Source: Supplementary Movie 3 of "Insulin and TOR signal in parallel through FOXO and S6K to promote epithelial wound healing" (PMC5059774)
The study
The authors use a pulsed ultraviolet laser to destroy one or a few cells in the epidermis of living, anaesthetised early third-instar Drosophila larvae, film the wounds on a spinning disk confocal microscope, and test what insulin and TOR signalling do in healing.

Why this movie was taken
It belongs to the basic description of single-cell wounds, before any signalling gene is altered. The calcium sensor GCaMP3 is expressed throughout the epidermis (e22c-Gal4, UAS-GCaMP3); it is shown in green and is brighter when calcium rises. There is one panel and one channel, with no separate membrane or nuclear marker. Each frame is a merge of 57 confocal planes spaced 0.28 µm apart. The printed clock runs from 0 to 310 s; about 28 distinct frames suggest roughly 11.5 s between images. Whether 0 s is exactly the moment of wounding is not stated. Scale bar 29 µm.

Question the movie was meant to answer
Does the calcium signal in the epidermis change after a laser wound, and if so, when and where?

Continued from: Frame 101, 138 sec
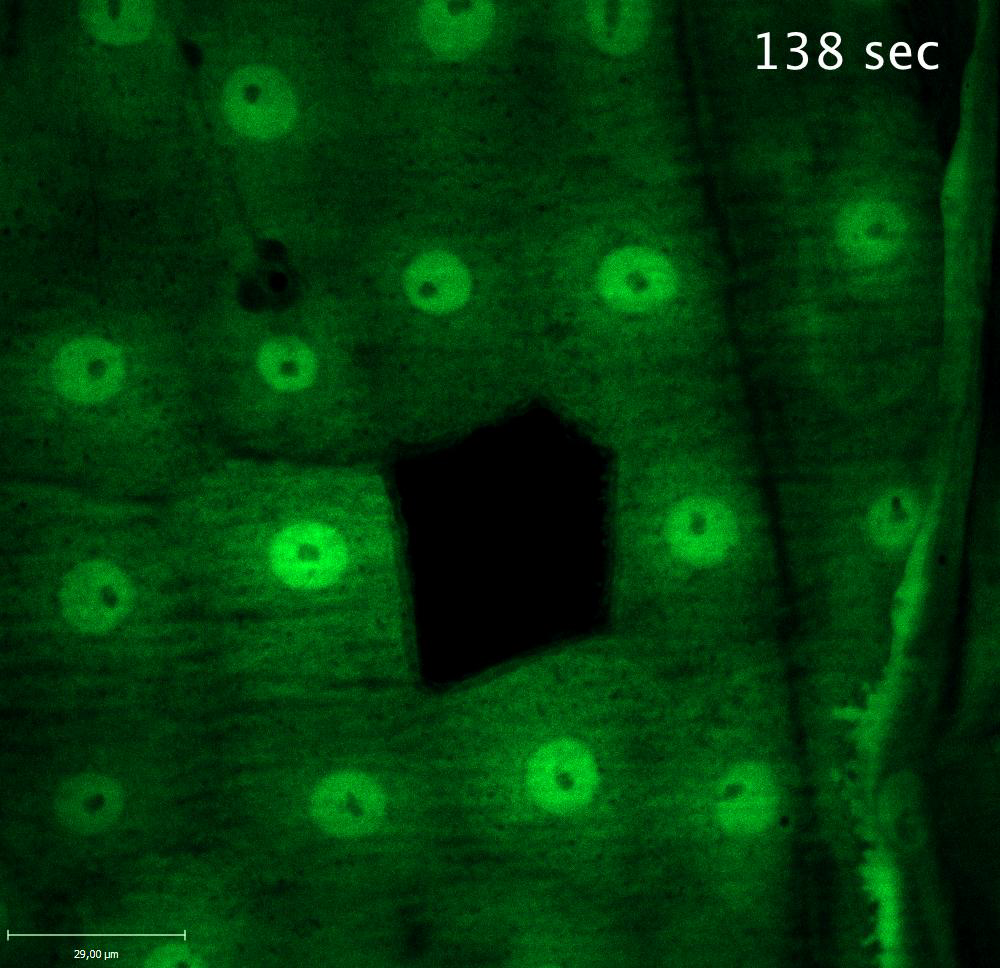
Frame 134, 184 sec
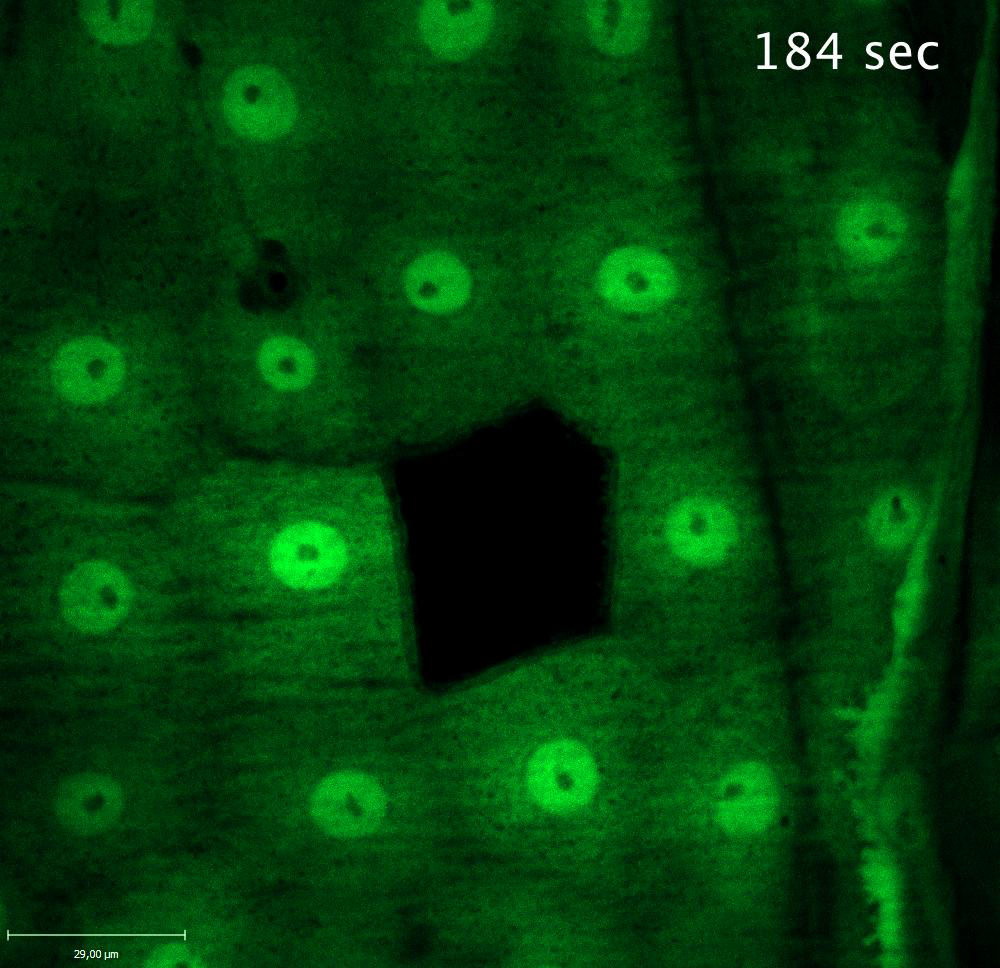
The epidermis stays in its plateau and gains a little: over these 46 s nearly every nucleus, beside the wound and farther out, recovers about 6–14% of its GCaMP3 signal. No cell newly lights up, none returns to the near-dark state, and no second wave crosses the tissue. The small rise argues against bleaching as a strong influence. Entry or store release may slightly exceed pumping across the sheet, although a rise shared so evenly could also reflect focus or illumination. Either way, cells at the wound and farther out are now changing together rather than one after another.

The brightest flanking neighbour keeps its bright nucleus and its sharp step against the dimmer cell, so the two still do not equalise. The elongated structure's middle and farther stretches barely change and its outline is stable, so the gain noted at 138 s was not the start of further spread.

The gap's edges have not advanced. Any early reorganisation of the neighbours' cytoskeleton would be invisible with this sensor.

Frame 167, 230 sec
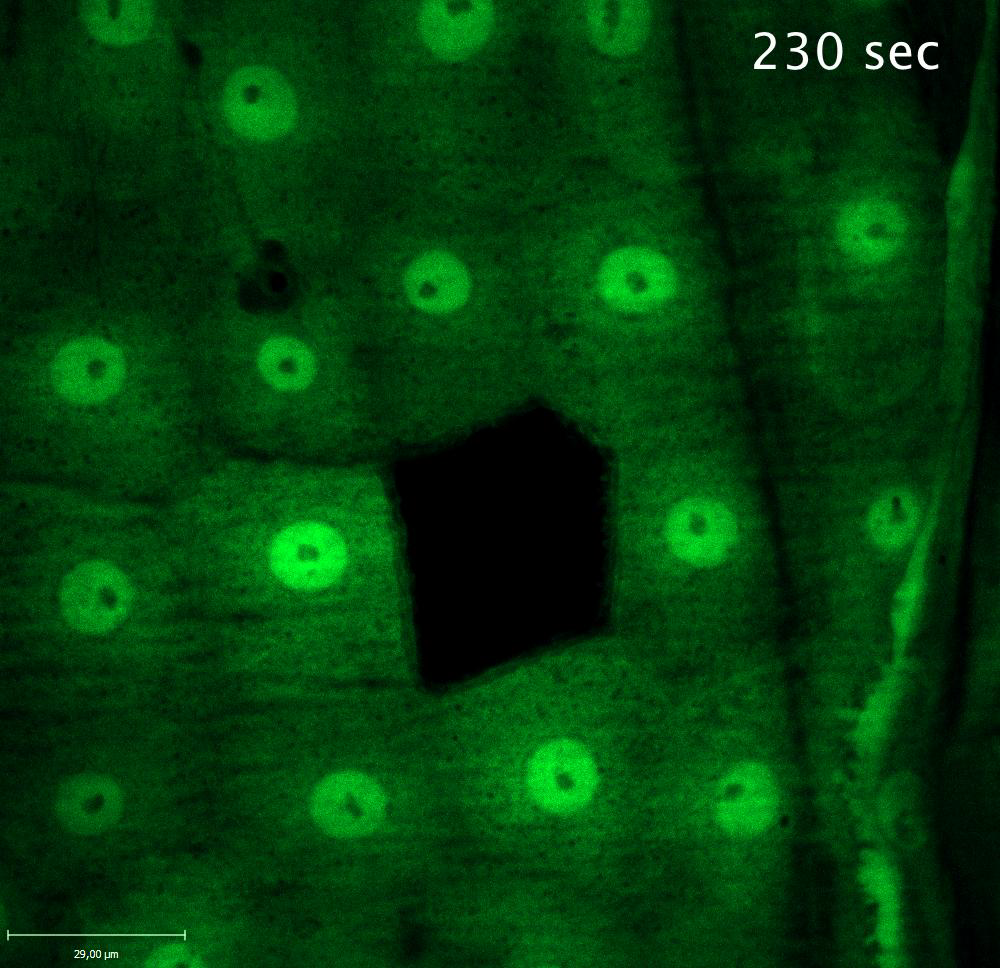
The epidermis keeps its calcium plateau almost unchanged for another 46 s. No cell newly lights up, no second wave passes, and no cell returns to the near-dark state seen at 0 s. The brightest flanking neighbour's nucleus and the nuclei farther out hold their GCaMP3 signal, so any net calcium loss is too slow to detect here. Such a hold fits ongoing entry or ER leak balanced by pumping. In many other cells, emptied ER stores open plasma-membrane channels that sustain such a plateau, but nothing here tests that.

The cells also keep their relative brightness, including the step beside the brightest neighbour. I earlier read that step as unequal calcium, but GCaMP3 is an intensity-only sensor, so a steady difference could partly reflect how much sensor each cell makes.

The gap's straight edges still have not advanced, so almost four minutes of signalling have produced no measurable closure.

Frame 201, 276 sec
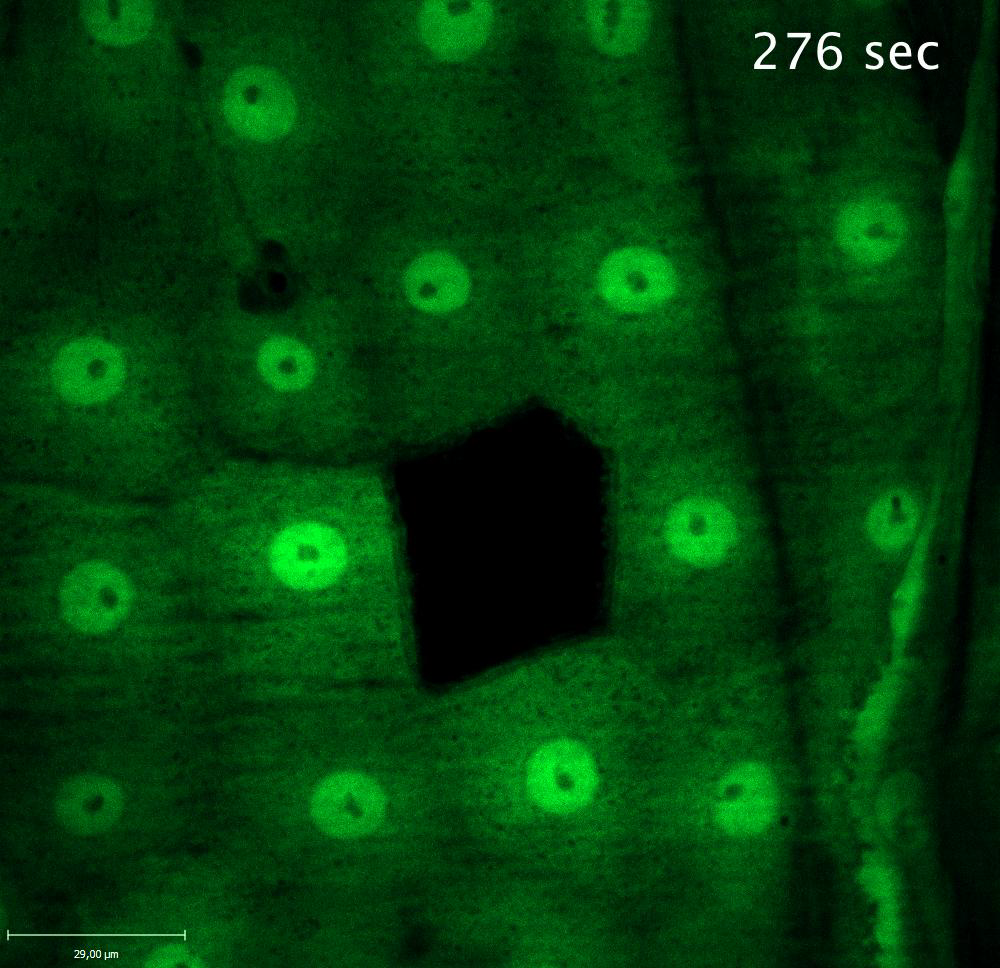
The epidermis still holds its calcium plateau at 276 s: over these 46 s no cell newly lights up, no second wave crosses the tissue, and no cell falls back to its near-dark state at 0 s. GCaMP3 releases calcium within seconds at most, so a signal lasting minutes cannot be sensor lag. Calcium itself must remain raised, probably because slow entry or ER leak keeps pace with pumping.

The plateau includes cells well away from the wound as well as its direct neighbours, so torn membranes at the edge are unlikely to be its only source. The brightest flanking neighbour and its dimmer neighbour keep their difference, which still cannot separate unequal calcium from unequal sensor.

The gap's edges have not advanced. A fast calcium response without closure fits a role as an early alarm, but this movie cannot show that calcium triggers the later repair.

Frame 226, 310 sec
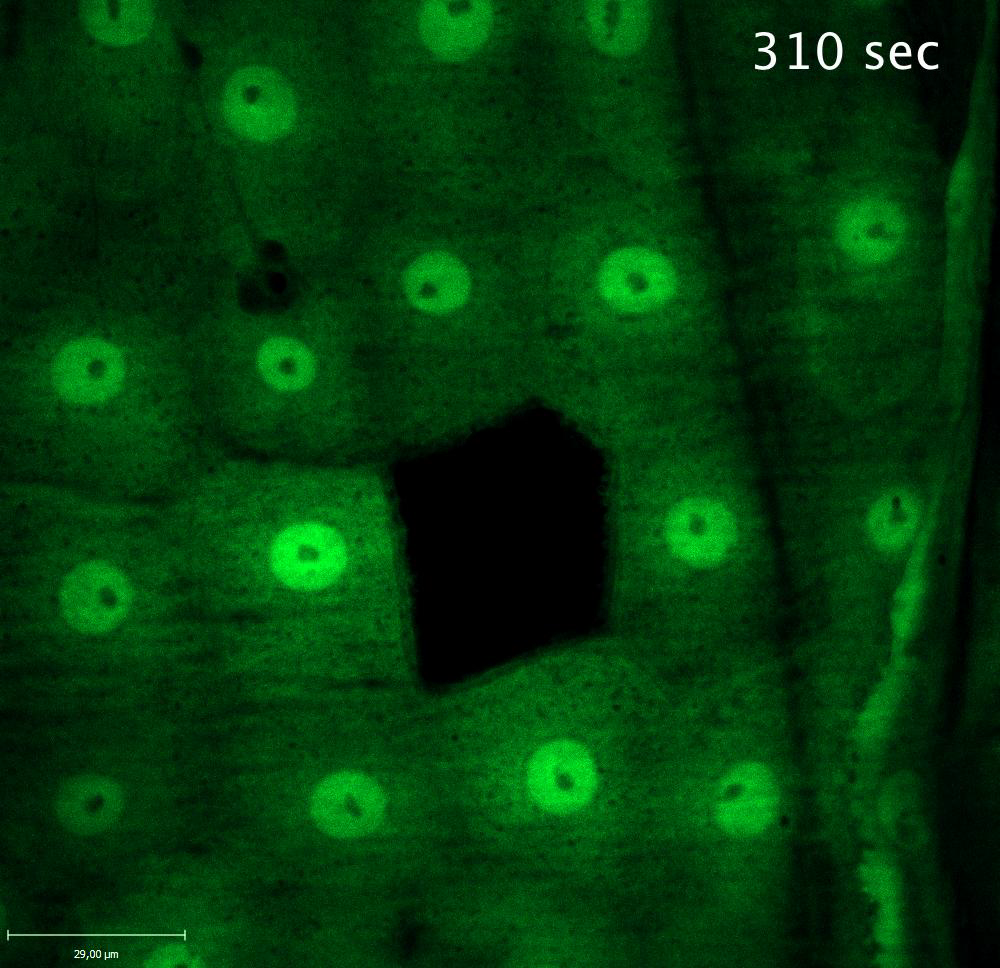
The epidermis ends the movie still on its calcium plateau. Over these 34 s no cell newly lights up and no second wave passes. Most cells dim by only about 3%, near and far alike, and keep their relative GCaMP3 brightness. Outer cells are still about ten times brighter than they were at 11 s, before the wave reached them, so calcium is clearly well above its pre-wave level. Recovery by pumping therefore takes longer than five minutes. In wounded fly embryos the signal takes roughly 15 minutes to fade, and the wound-edge cells recover last (PMC3629559).

The elongated structure near the possible segment border changes more. Its middle stretch dims by about 15% and its tooth-like projections become less distinct, while the stretch farther along keeps them. Calcium could be falling locally, but slight tissue movement could produce the same change.

The gap still covers about 1,200 µm², so the neighbours have not measurably advanced. Overall, calcium rises beside the wound within one imaging interval, reaches second-ring cells about two diameters away by 23 s and others about 100 µm away by 34 s, and outlasts that spread by minutes, all before visible closure.

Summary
Epidermal cells keep cytosolic calcium low by pumping it out or into the ER, so breaking one cell can alert the sheet faster than any movement could. GCaMP3 is barely detectable at 0 s. At 11 s the rise is caught crossing the first ring of neighbours, with a sharp front 40–45 µm from the laser lesion. By 23 s it reaches second-ring cells up to about 75 µm away, and one patch farther out, as the destroyed cell loses its sensor. Between 34 and 57 s the response is uneven: some cells stay bright, while others fall, two of them almost to rest at 46 s, and then surge again, which suggests repeat release. Signal declines by about 16% everywhere from 80 to 115 s, recovers by about half that amount by 184 s, and then holds nearly steady to 310 s. Cells that do not touch the wound respond later, which fits relay through gap junctions, a diffusing damage ligand or both; neither was tested here, although wave spread in embryonic epidermis depends on the gap-junction protein Inx2 (PMC3629559). Slow entry or ER leak balanced by pumping could sustain the plateau. The gap stays open throughout, so calcium signalling precedes substantial closure.

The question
Yes: epidermal calcium rises after wounding. The 11 s frame shows the rise moving outward through the first neighbours, and the 23 and 34 s frames show it in second-ring cells about two diameters away and in some about 100 µm away. The 92, 184 and 310 s frames show it persisting both near and far, strongest in one flanking neighbour. The movie answers whether and where clearly, but when only partly. The wounding time is unstated, and images about 11.5 s apart miss the onset. The 0 s frame has a raised background, so the better baseline is the outer cells at 11 s, which later become about ten times brighter. Recovery lies beyond the recording. Without an unwounded control or a calcium-insensitive reporter, absolute levels, differences between cells and the small shared drifts after 80 s remain uncertain.

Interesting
The faint signal at 0 s is strongest at the future gap and in some of its neighbours. No laser lesion is visible yet, and cells that are brighter at 0 s also tend to be brighter at 310 s, so unequal sensor is more likely than an early response. Confidence is moderate; several pre-wound frames and a calcium-insensitive co-marker would decide.

Two outer cells, on opposite sides of the wound, drop almost to rest at 46 s and are bright again by 57–69 s while their neighbours stay lit. They may release calcium a second time. Confidence is moderate to high that the changes follow cell borders, low for the cause; faster imaging with IP3-receptor or innexin knockdown would test it.

Elongated, toothed cells near a possible segment border light up along about 70 µm between 23 and 34 s, while a thin strip farther along the same fold was already bright at 11 s, before the front was near. They may be tendon cells with their own calcium behaviour. Confidence is low for identity and for any link to the wound wave; a tendon-cell marker and an unwounded control would test it.

By 310 s the gap's margin looks slightly rougher and one corner rounder than at 34 s, although its area is unchanged at about 1,200 µm². Neighbours may be starting protrusions or edge contraction, although drift or swelling could explain it. Confidence is low; actin and myosin reporters filmed for longer, with and without calcium buffering, would test it.

